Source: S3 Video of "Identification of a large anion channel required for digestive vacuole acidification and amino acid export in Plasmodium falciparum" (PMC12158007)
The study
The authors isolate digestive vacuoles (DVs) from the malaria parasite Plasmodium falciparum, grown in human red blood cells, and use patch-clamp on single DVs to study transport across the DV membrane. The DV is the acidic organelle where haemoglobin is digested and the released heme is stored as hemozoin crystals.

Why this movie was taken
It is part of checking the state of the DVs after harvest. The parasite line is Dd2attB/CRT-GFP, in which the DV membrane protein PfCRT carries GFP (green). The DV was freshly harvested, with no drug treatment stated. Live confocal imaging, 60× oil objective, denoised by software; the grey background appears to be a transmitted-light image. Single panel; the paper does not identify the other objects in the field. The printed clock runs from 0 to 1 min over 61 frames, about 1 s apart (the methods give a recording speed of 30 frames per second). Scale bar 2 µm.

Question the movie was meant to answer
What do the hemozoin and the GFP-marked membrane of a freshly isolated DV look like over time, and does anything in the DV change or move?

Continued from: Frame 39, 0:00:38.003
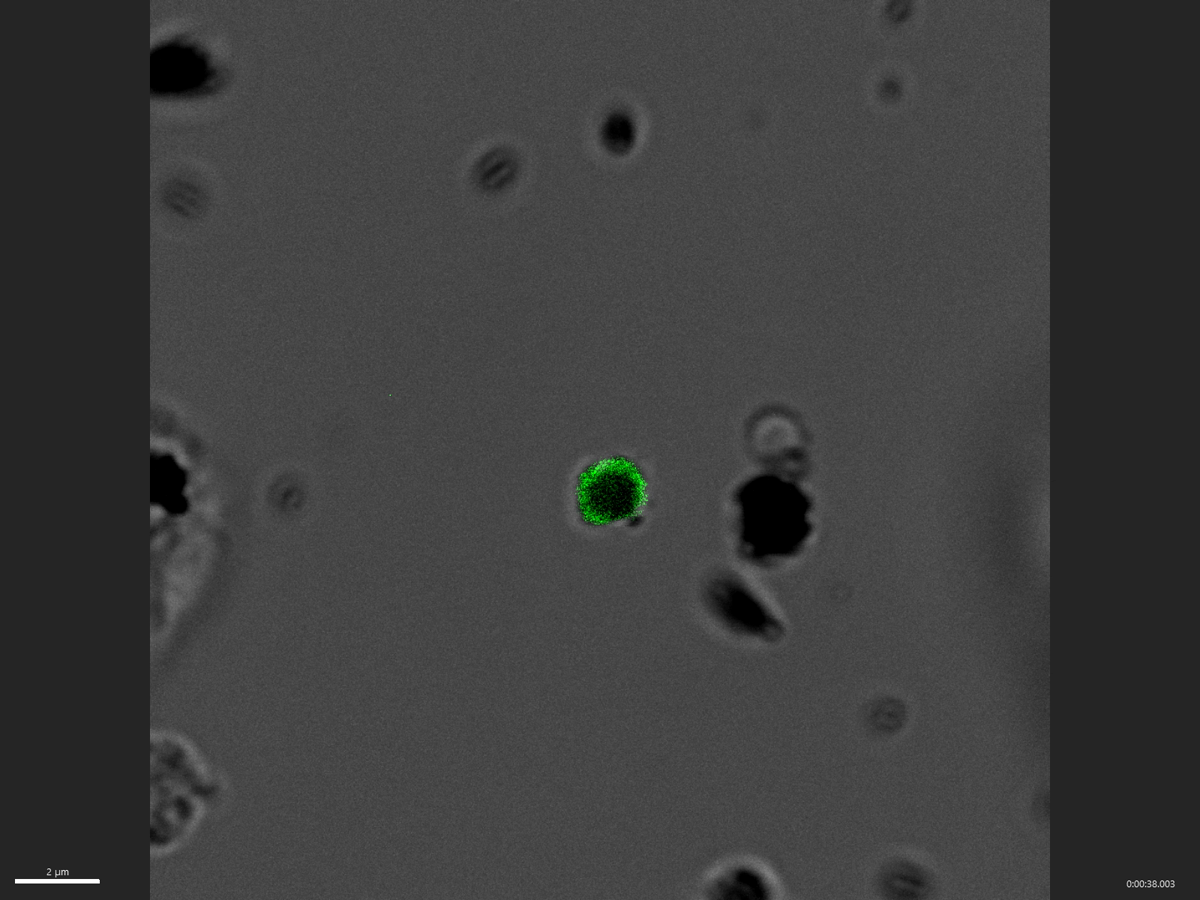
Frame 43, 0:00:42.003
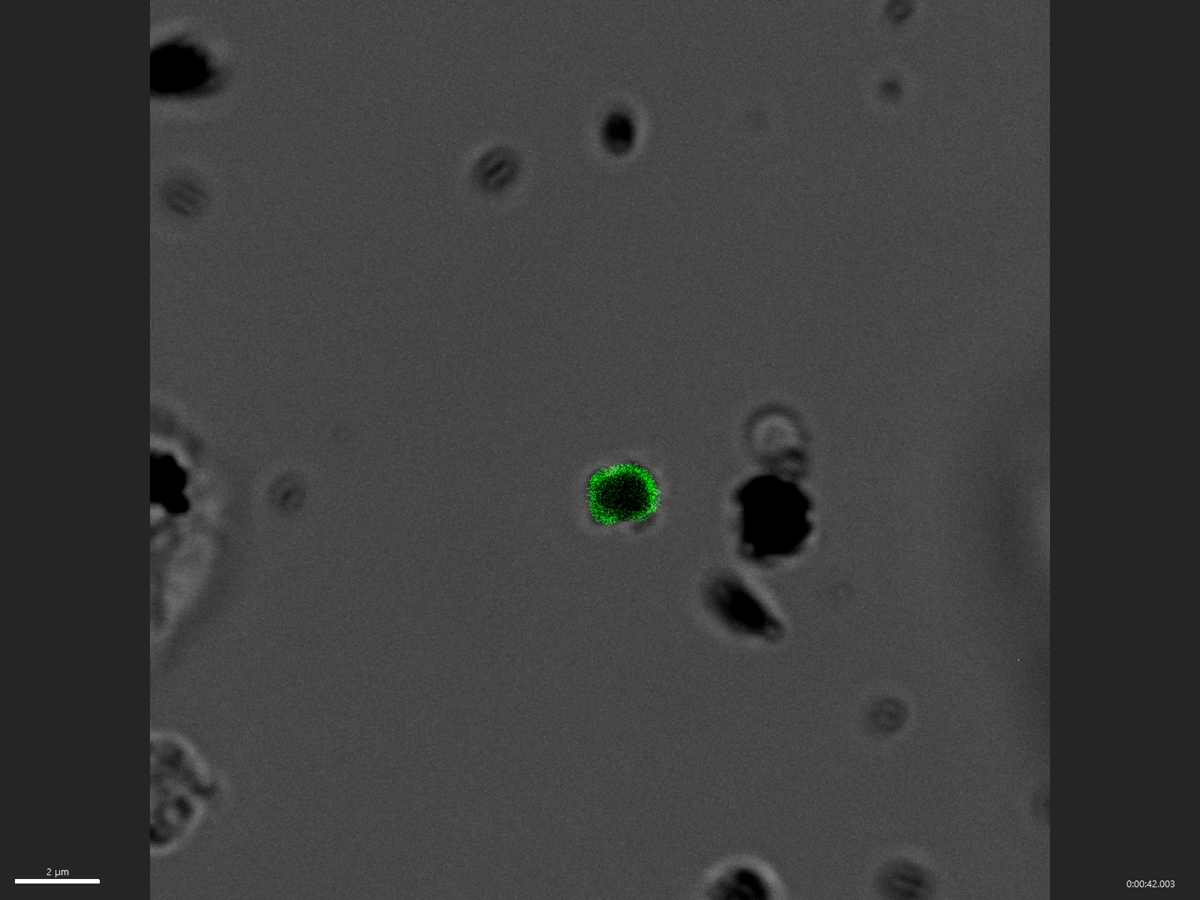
The isolated DV rocks back toward the large dark neighbour, ending about 0.3 µm closer, while the other bodies stay still. It moves about 0.1 µm inward in each of the first two seconds, slips about as far back at 41 s, then makes its largest step, about 0.2 µm, in the last second. This reversing motion still fits thermal jostling on a loose tether.

The attached bump fades by 40 s, darkens with the slip back and fades again with the final step. This supports rocking that carries it through focus. However, the section flattens in the first second to about 1.8 by 1.5 µm and stays flat when the bump sharpens, so the bump follows the swing better than it follows roundness.

PfCRT-GFP now shows more clearly on both sides of a narrow notch, as a fold or small gap would look, and the outline turns squarish without visible rupture. The presumed hemozoin core looks darker and better bounded, probably from a new section; no separate crystal movement is resolved.

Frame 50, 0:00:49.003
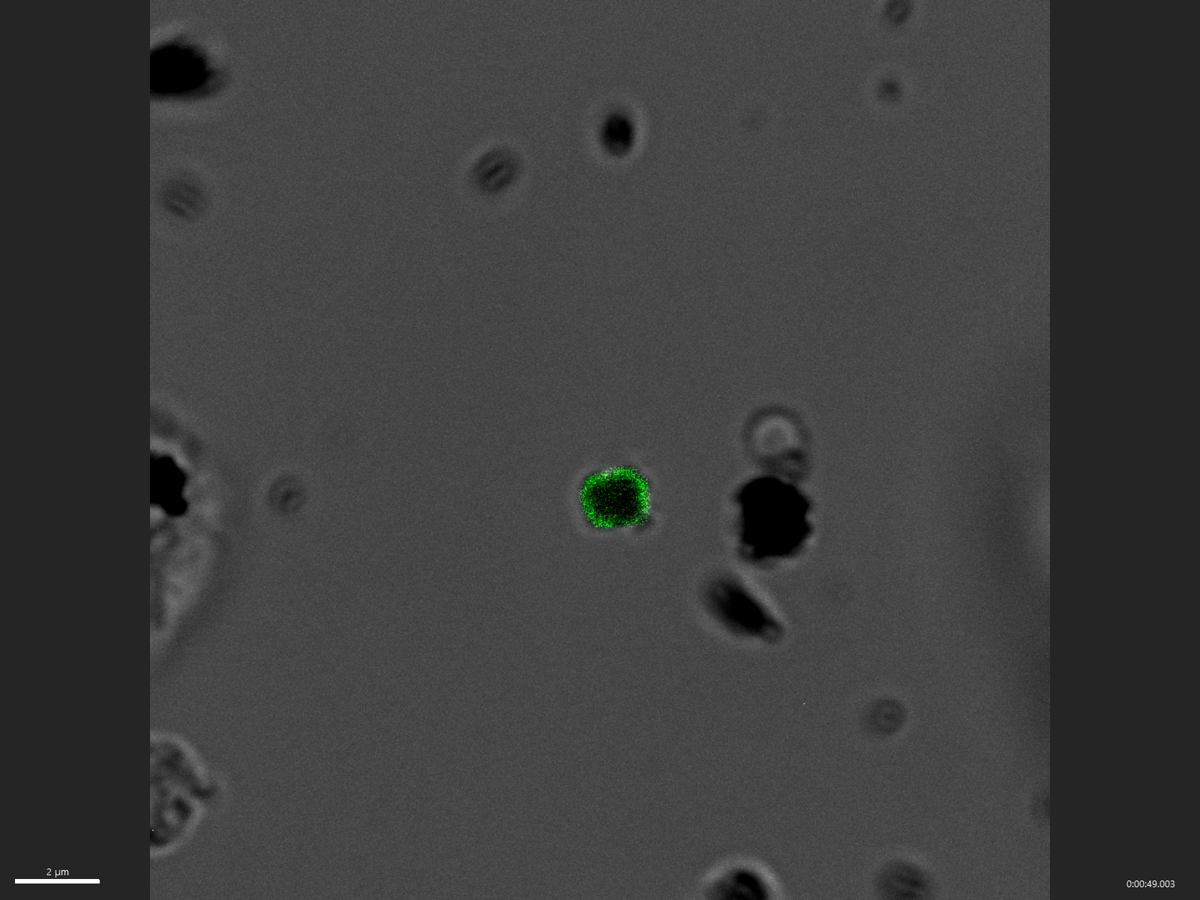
The isolated DV swings back outward and keeps rocking in place. It moves about 0.2 µm away from the large dark neighbour in the first second, lies farthest out at 45 s, swings about 0.16 µm inward at 46 s, then moves outward again by 48 s and about 0.1 µm sideways in the last second, while the other bodies stay still. Repeated reversals without net travel still fit thermal jostling on a loose tether.

The attached bump is dark from 43 to 45 s, fades with the inward swing and darkens when the DV moves out again at 48 s, which again supports rocking that carries it through focus. It ends some 10–15° further around the rim toward the neighbour than at 42 s, so the DV probably turned too.

PfCRT-GFP now runs almost continuously along the lower edge, with only thinning beside the bump. Closure of the 42 s notch favours a fold or a changed section over a lasting gap. The section rounds slightly at 46 and 48 s, then ends squarish at about 1.75 by 1.5 µm, without progressive shrinkage. The presumed hemozoin core follows this outline, with no separate crystal movement resolved.

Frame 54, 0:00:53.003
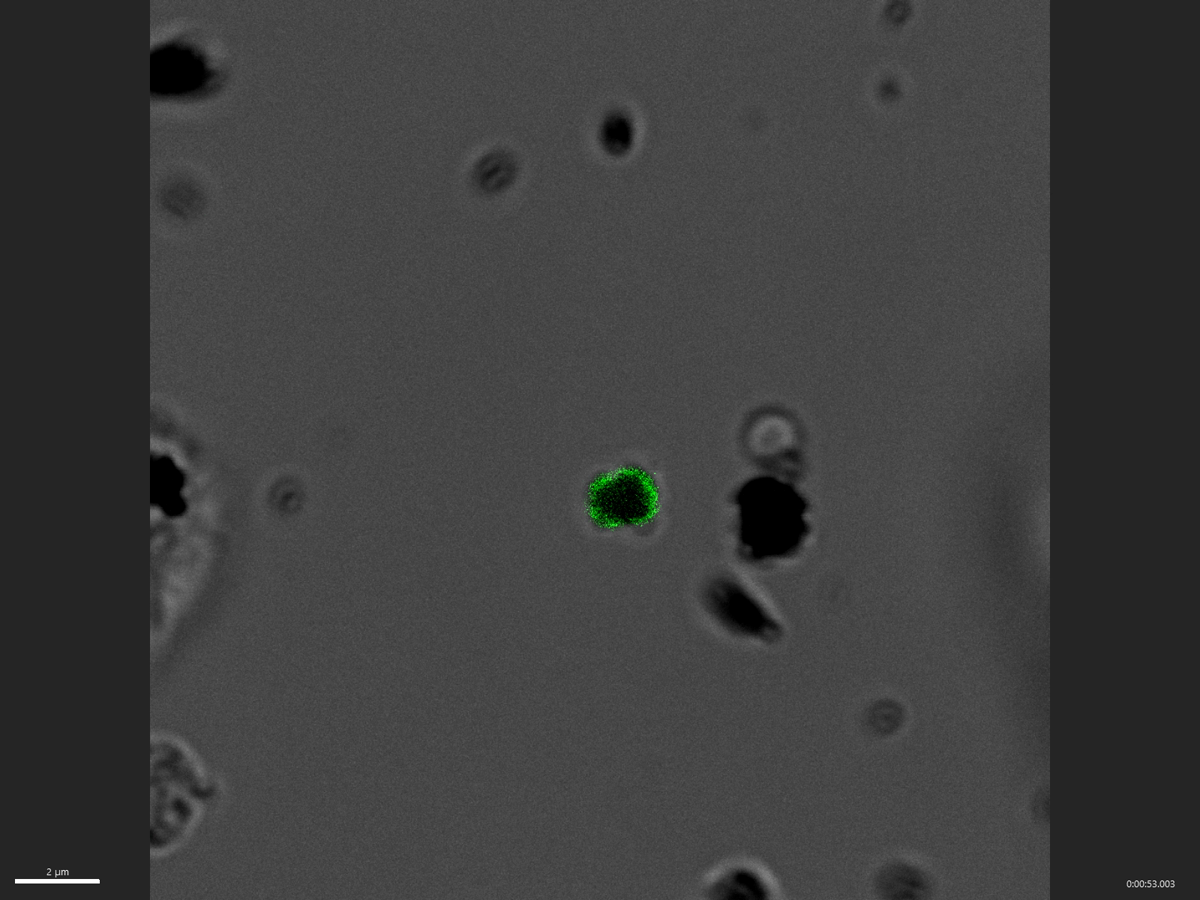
The isolated DV keeps rocking and ends about 0.2 µm closer to the large dark neighbour, while the other bodies stay still. It moves roughly 0.15 µm inward in the first second, swings back about 0.2 µm in the next, past its starting point, then returns in two inward steps of about 0.17 and 0.12 µm. These reversals still fit thermal jostling on a loose tether.

The attached bump is sharp on the outward swing and becomes a faint halo on the return, again fitting rocking through focus. It ends some 10–15° further around the rim, away from the neighbour. This inward swing and opposite turn match 25 s, so sliding and turning are probably linked, as in a body pivoting on an off-centre attachment.

PfCRT-GFP dips into a clear notch below, reversing the near-closure at 49 s, and the dent in the upper rim shows clearly again. Tilt or flexing explains both better than new damage. The presumed hemozoin core reaches toward the notch, but no contents visibly escape and no separate crystal movement is resolved.

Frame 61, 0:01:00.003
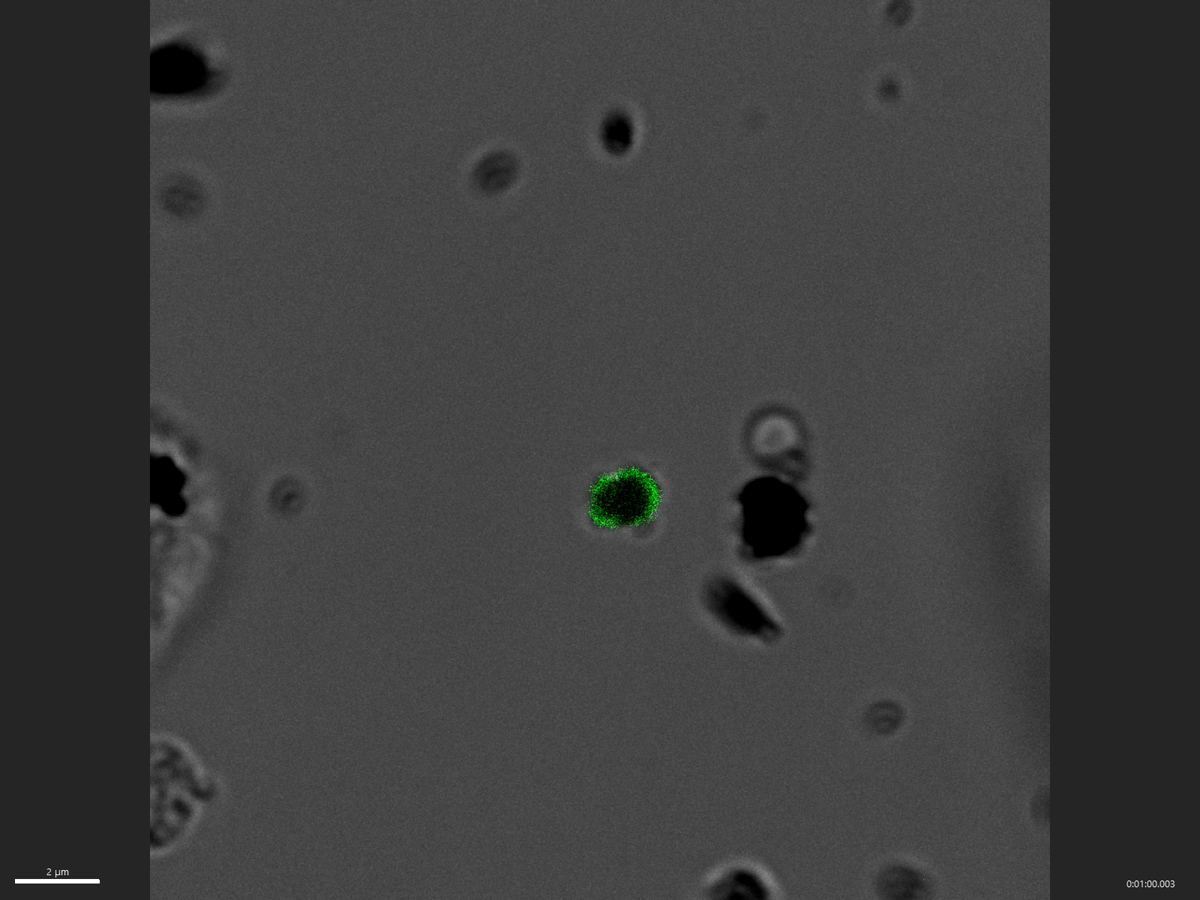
The isolated DV finishes the minute almost where this interval began. It moves about 0.05 µm outward in the first second, holds until 56 s, swings about 0.15 µm away from the large dark neighbour at 57 s and comes most of the way back a second later. In the last second it moves about 0.15 µm toward the neighbour, which shifts by only about 0.02 µm, so the step is the DV's own. Thermal jostling on a loose tether still explains it.

The bump is faint until 56 s, turns dark with the outward swing at 57 s and fades again, most clearly with the final inward step, although it remains visible. Its sharpness still follows the swing, as rocking about an attachment would produce. The 53 s notch closes to a thin, shallow dip in the PfCRT-GFP band, which again favours a fold or tilted section over a lasting hole. The final section, about 1.8 by 1.45 µm with its familiar upper peak, is within the range that tilting or flexing could give.

Across the minute, the membrane keeps its transporter and the presumed hemozoin stays enclosed, without visible swelling or spillage. The dark body and membrane move together throughout. Crystal movement inside is not excluded, because the contents appear uniformly black and individual crystals cannot be seen. Acidity and transport remain untested here.

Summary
The digestive vacuole (DV) encloses haemoglobin breakdown and stores the released heme as hemozoin, while transporters such as PfCRT move solutes across its membrane. Outside parasite and host cell, this DV kept PfCRT-GFP around nearly its whole edge for the full minute, with a dark, presumably hemozoin-rich body inside and no visible swelling or spillage. It rocked in place by typically 0.1 µm a second, made its largest opposite jumps (about 0.35 and 0.3 µm) at 24–25 s, was briefly quieter until 33 s, and crept sideways only about 0.2 µm in the minute. Each step tended to undo the last, and the spread hardly grew between one and five seconds, as expected for a body held on a loose tether and jostled thermally.

Sliding, turning and tilting go together. The attached bump darkens whenever the DV swings away from the large dark neighbour and fades when it swings in, almost without exception, while the bodies nearby do not sharpen and blur in step with it. Rocking about an attachment therefore explains the bump better than focus shifts. The section changed between round and flattened (about 1.8 by 1.6 to 1.8 by 1.45 µm) independently of the bump, through tilt, flexing or movement during scanning.

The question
The movie answers it partly. The PfCRT-GFP membrane stays around a dark body (0–60 s) and the whole DV moves while its neighbours stay nearly fixed (best at 6, 17 and 24–25 s). The notch repeatedly opens and closes (42, 49, 53 and 60 s) without obvious rupture.

It does not settle whether hemozoin moves inside. The dark body and the membrane shift together, their centres staying within a few hundredths of a micrometre of a constant offset. But the contents appear uniformly black and frames come once a second, so crystals rearranging inside would be missed. In the companion movie of a DV inside its red cell, dark clumps visibly rearrange within the PfCRT-GFP boundary. In the companion movie captioned as loss of tumbling after about 1 h, the DV hardly moves at all, roughly ten times less per second than here. That is one other DV, which may simply be stuck, so the contrast does not prove active movement here. Acidity and transport are not tested.

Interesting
1. PfCRT-GFP dims by about half between 0 and 60 s while still outlining the DV. Photobleaching is most likely (fairly confident), since the motionless DV in the 1 h movie dims similarly. PfCRT's tails face the cytosol (PMC7413254), so GFP there should now face the bath, and luminal acid is an unlikely cause. Tags on those tails abolished peptide transport in frog oocytes (PMC7413254), so the signal reports where PfCRT is, not that it works. Test: vary laser dose, image unexposed DVs at 60 s, and change bath pH.

2. The PfCRT-poor notch and the unlabelled bump stay close together and tend to shift around the rim together (8, 24 and 25 s). This could be a fold, an attached parasite remnant or a membrane patch lacking PfCRT. Their association is fairly sure, their identity unknown. Test: a general membrane dye with z-stacks, then correlative electron microscopy.

3. The dark body keeps a shallow dent under one part of the upper rim all minute, even when the membrane outline looks smooth. Freely tumbling contents should blur such a feature, so this may mean packed crystals, or a fixed dent in the DV itself (low confidence). Test: fast transmitted-light imaging, exposed to show detail inside the DV, from harvest to 1 h, with a pH reporter and with or without ATP.

